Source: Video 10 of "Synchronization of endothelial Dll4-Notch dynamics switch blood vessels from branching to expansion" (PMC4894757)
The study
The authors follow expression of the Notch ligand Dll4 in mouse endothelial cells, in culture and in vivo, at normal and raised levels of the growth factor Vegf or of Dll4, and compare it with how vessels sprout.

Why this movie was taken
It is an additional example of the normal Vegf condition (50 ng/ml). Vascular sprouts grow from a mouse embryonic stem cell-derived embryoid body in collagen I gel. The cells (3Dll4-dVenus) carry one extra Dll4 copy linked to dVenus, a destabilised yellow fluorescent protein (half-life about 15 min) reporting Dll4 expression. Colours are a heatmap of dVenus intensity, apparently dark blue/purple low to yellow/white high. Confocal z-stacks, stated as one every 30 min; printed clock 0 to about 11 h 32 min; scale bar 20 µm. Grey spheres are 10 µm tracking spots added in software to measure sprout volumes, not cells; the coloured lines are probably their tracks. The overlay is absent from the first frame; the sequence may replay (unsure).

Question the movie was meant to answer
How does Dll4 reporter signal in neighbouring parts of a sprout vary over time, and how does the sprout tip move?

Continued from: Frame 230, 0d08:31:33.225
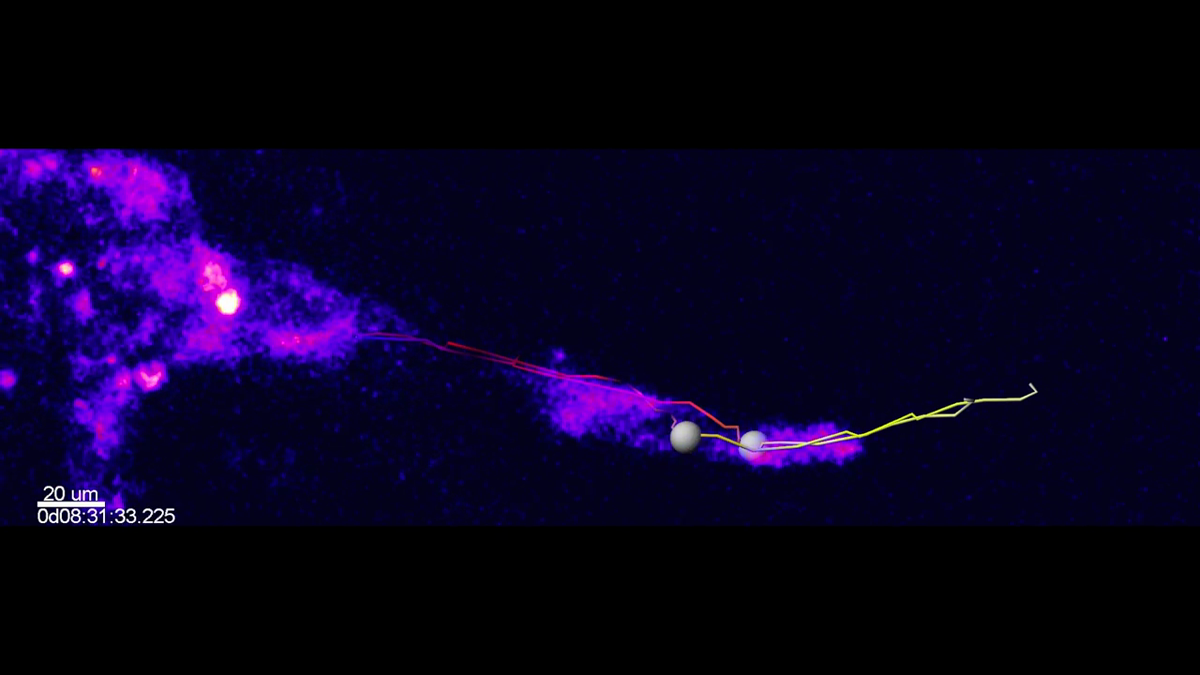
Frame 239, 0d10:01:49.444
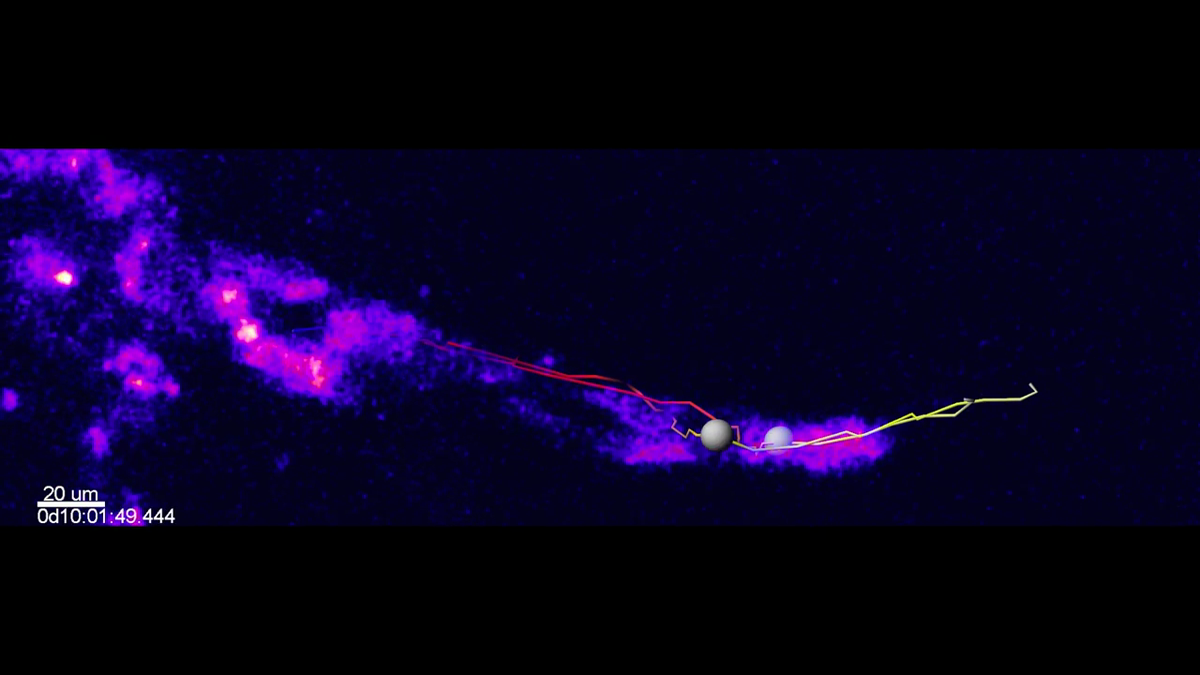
The sprout's rear reorganises before its front moves again. Both tracked positions gain only about 2 µm by 9 h 31, then about 6 µm together with the tip; they stay in order and 19-20 µm apart. Meanwhile the follower's rear draws forward 10-15 µm, then the follower splits into dimmer limbs as the leader keeps its Dll4 reporter. The tracked pair now straddles this boundary, consistent with neighbouring parts diverging in Dll4, though cell thinning could contribute.

At the base, the dark space opens mainly after 9 h 31 as a Dll4-low strand reaches toward the follower. The round cell shifts about 11 µm toward the lower side of the base, while the small spot beside the follower barely moves, so local migration or tissue remodelling explains this better than drift. Its signal shrinks and dims.

Diffuse reporter behind the base also falls by 10 h, the first sign of a Dll4-poor neck between base and embryoid body. Retreating cells or lower Dll4 could produce it.

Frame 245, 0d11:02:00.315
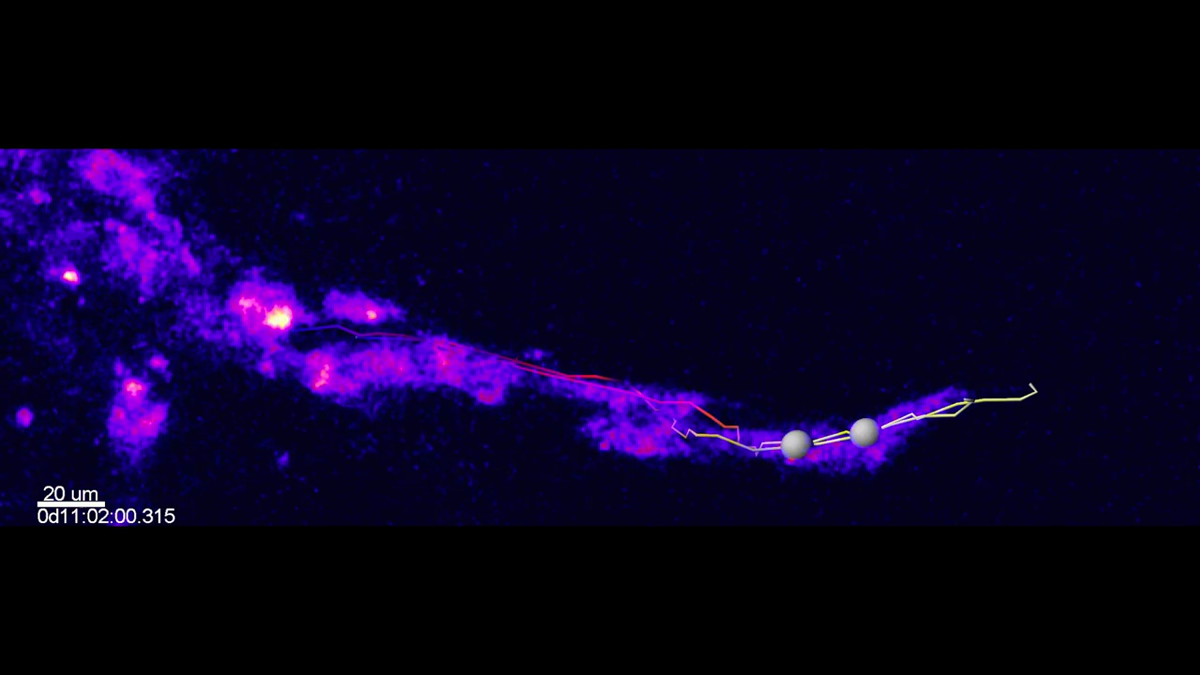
The leader stretches from its front while its rear stays almost still, probably through protrusion and adhesion ahead of any rear contraction. The tip and both tracked positions gain about 10 µm by 10 h 31 and about 14 µm in the next half hour. The pair stays in order, about 20 µm apart, with the front one about 31 µm behind the tip. The rear sphere passes from the leader-follower boundary into the leader, again following position rather than a segment. The follower's rear also barely moves, so it adds nothing to this surge.

At the base, the parts move separately. The lower limb's front advances about 27 µm at a steady pace, the upper limb about 15 µm. By 10 h 31, a gap separates the lower limb from the bright round cell, whose focus joins a neighbouring one and brightens by 11 h. Renewed Dll4 is possible, but overlap or compaction could contribute; reporter in the stretched leader falls meanwhile, which thinning could explain.

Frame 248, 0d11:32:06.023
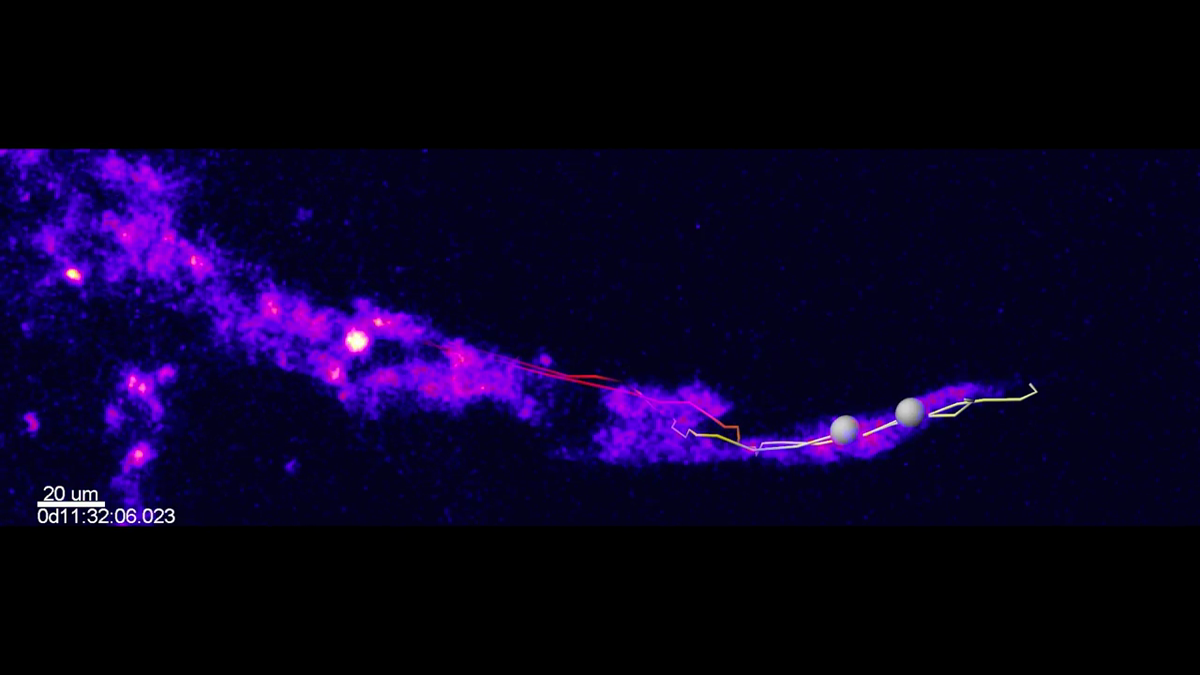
The base reorganises rather than moving as a block. Its bright round signal travels about 24 µm forward, while the foci in the limbs on either side shift only 3-5 µm and the patch it leaves behind about 8 µm. Probably a cell moves past its neighbours, although a different cell brightening could look the same. Its saturated core is only about 7 µm wide, small for a rounded mitotic cell, so a dying cell or fragment remains plausible. It now reconnects the upper limb to the base and nearly re-encloses the dark space, too changeable to call a lumen.

The tip gains about 10 µm and the tracked pair about 15 µm, still 20 µm apart, as the leader thins. The follower fills into a broader, more even Dll4-positive body, while its upper link to the base disappears; its rear barely moves, so extension ahead again outpaces the rear. The lower cell group fragments into dim patches and one focus, consistent with locally falling Dll4 or cell loss.

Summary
In other work, Vegf raises Dll4, and Dll4-Notch signalling lowers Vegf sensitivity and Dll4 in neighbours (PMC4894754). dVenus is short-lived, so it shows recent Dll4 expression. Here an endothelial sprout from an embryoid body invades collagen in steps, its tip advancing roughly 190-200 µm in 14.5 h. The front is two Dll4-dim prongs at first; by 2 h 30 a Dll4-positive segment, apparently the front half of the divided follower, leads. The leader stretches by 4 h 30 and compacts by 7 h, its summed reporter falling by about a quarter. The tip then nearly stalls while the follower shortens from about 100 to 50 µm by 8 h 31, probably by contraction. The base extends by 10 h, the leader stretches again by 11 h, and base and follower adjoin by 12 h. By 14 h 32 base, follower and leader are distinct again, and a Dll4-poor neck lies behind the base. Reporter gaps repeatedly open and close, so they do not establish detachment. One arm of the embryoid body loses most of its reporter early.

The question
The movie answers partly. Tip movement is clear: it averages about 13 µm/h, with surges (about 26 µm from 4 h to 4 h 30; about 27 µm from 10 h to 11 h) and near-stalls (2 h 30 to 3 h 30; 7 h to 8 h; after 14 h). Dll4 reporter also varies locally rather than following a fixed tip-high pattern: the front 30 µm is dim until 2 h, rises to 3 h 30, is strongest near 10 h, and fades through the thin, advancing tip by 13 h, partly because it thins. The front 30 µm and the next 30 µm show only a weak opposite trend (correlation about -0.3). A focus at the follower's rear is bright from 13 h to 14 h and fades by 14 h 32, which could be a Dll4 pulse, but the follower as a whole keeps its level. Alternation between cells is not shown: borders are unmarked and thickness changes brightness. The spheres sit at set distances behind the tip, so they cannot show tip exchange.

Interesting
1. A Dll4-bright rear segment seems to replace the Dll4-dim tip between 1 h and 2 h 30. In other sprouting assays cells overtake the tip every few hours (PMC4654812). I am fairly sure of the rearrangement of reporter, unsure that one cell passed another. Mosaic membrane or nuclear labels, imaged every 5 min, would test it.

2. Front and rear advance out of phase: the follower shortens while the tip stalls (7 h to 8 h 31), and its rear stays still while the tip surges (10 h to 11 h). I am confident of the timing, unsure of the mechanism. Myosin markers, collagen displacement and local myosin inhibition would test it.

3. A compact bright signal persists at the base for hours and shifts about 24 µm between 11 h 02 and 11 h 32, while nearby foci move only 3-5 µm. It could be a Dll4-high cell passing its neighbours, a dying fragment, or a second cell brightening. Confidence is low. Nuclear and caspase markers would separate these.

4. One arm of the embryoid body loses about two thirds of its reporter between 2 h and 5 h 31, while another part dips and recovers. Dll4 may fall locally, or cells may leave. I am confident that the loss is regional, not of its cause. A stable endothelial marker beside dVenus would distinguish them.

